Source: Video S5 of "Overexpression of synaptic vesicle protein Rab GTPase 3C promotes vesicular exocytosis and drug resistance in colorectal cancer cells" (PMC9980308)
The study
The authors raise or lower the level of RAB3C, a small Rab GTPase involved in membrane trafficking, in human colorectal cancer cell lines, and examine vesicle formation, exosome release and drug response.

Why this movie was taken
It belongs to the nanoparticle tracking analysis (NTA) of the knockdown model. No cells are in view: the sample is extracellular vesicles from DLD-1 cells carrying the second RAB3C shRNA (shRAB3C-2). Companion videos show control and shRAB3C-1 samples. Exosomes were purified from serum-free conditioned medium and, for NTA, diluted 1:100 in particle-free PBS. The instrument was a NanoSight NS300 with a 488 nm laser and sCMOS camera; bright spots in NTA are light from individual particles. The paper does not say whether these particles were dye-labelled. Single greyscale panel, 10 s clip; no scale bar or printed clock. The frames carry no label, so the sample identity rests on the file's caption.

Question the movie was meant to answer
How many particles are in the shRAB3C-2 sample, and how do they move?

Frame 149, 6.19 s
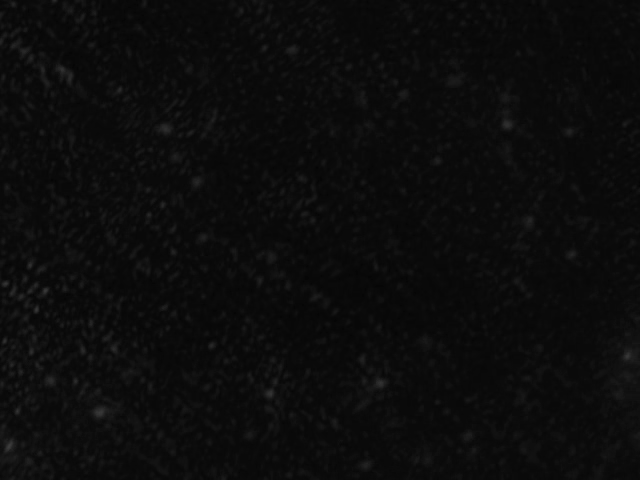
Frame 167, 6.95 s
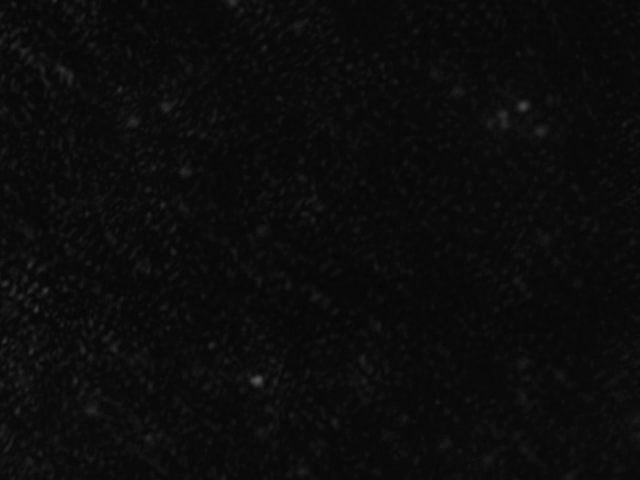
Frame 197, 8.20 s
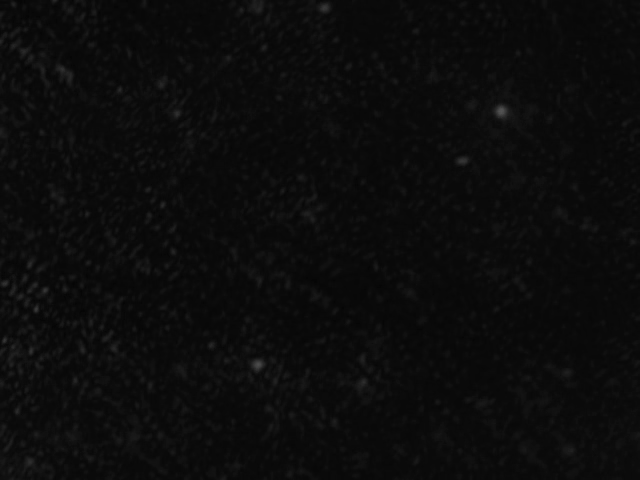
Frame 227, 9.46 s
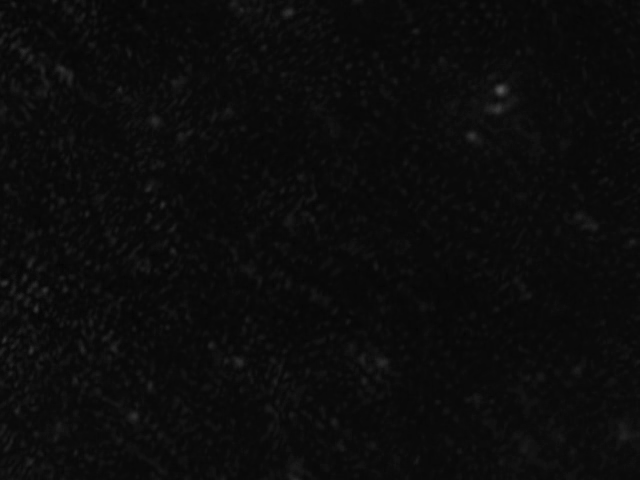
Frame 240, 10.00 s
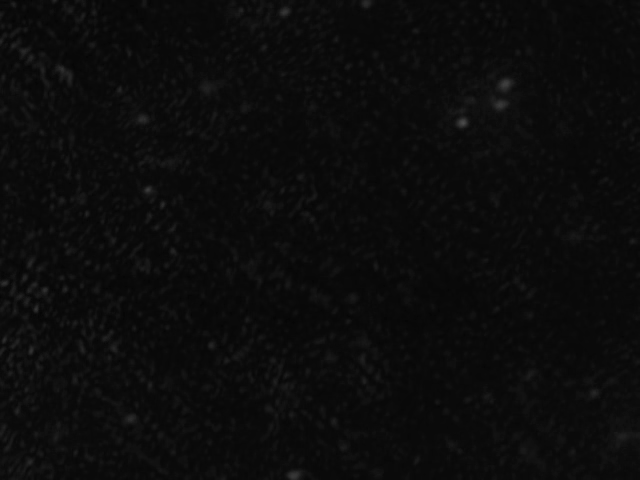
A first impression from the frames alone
Two particles may stay together for over four seconds, much longer than the notes allowed, while the gap keeps changing. The notes follow this pair from about 8.2 s. The contact sheets show a two-spot object in nearly the same place from about 5.7 s: side by side at 5.69, stacked at 5.98, among a small group at 6.82-7.11, diagonal at 7.41, side by side at 7.70, overlapped at 7.99-8.20 and apart again to 10.00 s. Other visible particles can move a comparable distance in well under a second, so two independent walkers would be expected to drift farther apart over four seconds. The changing gap and orientation exclude a rigid dimer but fit two vesicles on a flexible tether (surface glycan, DNA or protein strand) or repeated weak adhesion. The main weakness is identity: the spots are dim around 6.2-6.6 s, and partners may have been exchanged during the 6.8-7.1 s gathering. A third particle stays nearby from 8.2 s, which could mean a looser cluster or simply local crowding.

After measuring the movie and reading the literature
Two vesicles linger together, probably by chance
In one ten-second clip, two bright particles from a vesicle preparation stay close for about three seconds; that is uncommon for any one pair of free particles, but can happen among many, and nothing measured shows that they are joined.

The clip shows light from single particles in a vesicle preparation. The first reader saw two spots keeping company at upper right from 5.7 s to the end and proposed a flexible tether or repeated sticking. This is one event in one movie, and the tests that would show a bond (DNase, dilution, two-colour mixing) cannot be run on a video.

What is seen: in 78 of 78 fitted frames, 163 to 240 (3.2 s), two spots lie within 27 px, median 13.8, swinging through many orientations and fusing in the image twice. The earlier part does not hold up. In 19 of 32 frames from 137 to 168 the bright particle has two or more faint candidate partners, and some merge just before the steady partner emerges. One continuous partner is possible but not shown, so 'over four seconds' is unproven.

Does it need a bond? The evidence against chance comes first. Free particles here spread by about 20 px^2 per frame; a given pair of them would stay within 28 px for 78 frames only 0.7% of the time, or 2.3% with this pair's own slower separation. Real unrelated tracks give 0.6%. The dimmer spot also wanders unusually little, which I cannot fully explain.

Yet the pair was noticed because it stayed. Among 20-27 visible particles, 10-19% of such clips would hold one equally lasting pair, and 18-38% if partners may change at fusions; with 7-12 particles it is 1-4%. The stretch without fusion, 43 frames, is ordinary for 12-27 particles (27-86%). My first simulation gave higher odds from a halved diffusion rate; it is withdrawn. The proposed decisive test, a plateau in relative spread, does not discriminate: free walkers selected for staying give a similar curve, and the observed long-lag values lie within their range. The two spots' steps are nearly uncorrelated. Mirrored, hence unrelated, tracks in crowded S3 ran together for up to 114 frames. One of four other movies, S2, has an 80-frame pair, in cells with RAB3C raised, so nothing ties the event to knockdown.

The paper passages read use the videos for flux only; the NTA plot S6 could not be viewed. The nearest opened paper describes contact dimers of exosomes, not loose pairs.

Verdict: most likely a long near encounter in a crowded patch (about 75%). The bond is untested; a long flexible link has about 8-10% and is not excluded. The original 60 s recording or a DNase test would help.

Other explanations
Flexible tether (DNA or other long strand): about 10%. For: per-pair survival is only 0.7-2.3% for free walkers; gap bounded; dim spot confined. Against: gap distribution and MSD are those of selected free walkers; no step coupling; 27 px would be about 4 um at an assumed 0.17 um/px, too long for protein or glycan.
Loose floc or shared cluster: about 6%. For: 2.1 neighbours within 40 px here against 0.5 elsewhere (includes the partner itself); several dim spots gather at 142-168. Against: neighbours come and go separately.
Repeated weak adhesion: about 5%. For: image fusions that part again. Against: overlap in a projected volume needs no contact; contact itself was not testable.
Slow or otherwise hindered dim particle with an independent bright visitor: about 3%. For: dim spot's small spread. Against: for fusion-free frames 198-240 its 6.1 px is matched by 3% of ordinary windows, and labels across fusions favour compact paths.
Optical satellite of one particle: about 1%. Against: nearly equal brightness and 21-27 px gap at frames 230-232.
Rigid dimer: excluded by a 3-27 px gap.

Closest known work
Nearest: PMC5824382 (passages read), Physical exosome:exosome interactions. Same: paired exosomes in PBS, NanoSight sizing, argued to be common. Differs: contact dimers in EM and size curves, proposed as a hypothesis; no two-spot tracks with a changing gap. Left as new: only the unproven idea of a micrometre-scale loose link.
PMC5099918 (passages read): vesicles aggregate in saline; small aggregates by cryo-EM, NTA used. Differs: firm aggregates, no pair motion.
PMC5033606 (passages read): tetherin holds exosomes in clusters at the cell surface. Differs: molecular-length link, EM, no free pairs.
PMC12712889 (abstract only, not opened): tetherin homodimers tether exosomes to cells.
Searches found no loosely tethered EV pair followed by NTA; limited search.

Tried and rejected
First two-Gaussian run gave no output; repeated on crops. Automatic tracking breaks the main pair at its fusions, so it cannot serve as a fair detector. My first survival and field simulations used a diffusion rate half the correct one and overstated chance (17-55% of clips); corrected in checks. Frozen frames: none. Drift: below 1 px/frame in main and cancels in the gap. Plateau as proof of a tether: rejected by conditioned simulation. Step coupling: none shown. Confinement of the dim spot: unusual and unexplained over 78 frames, less so over 43.

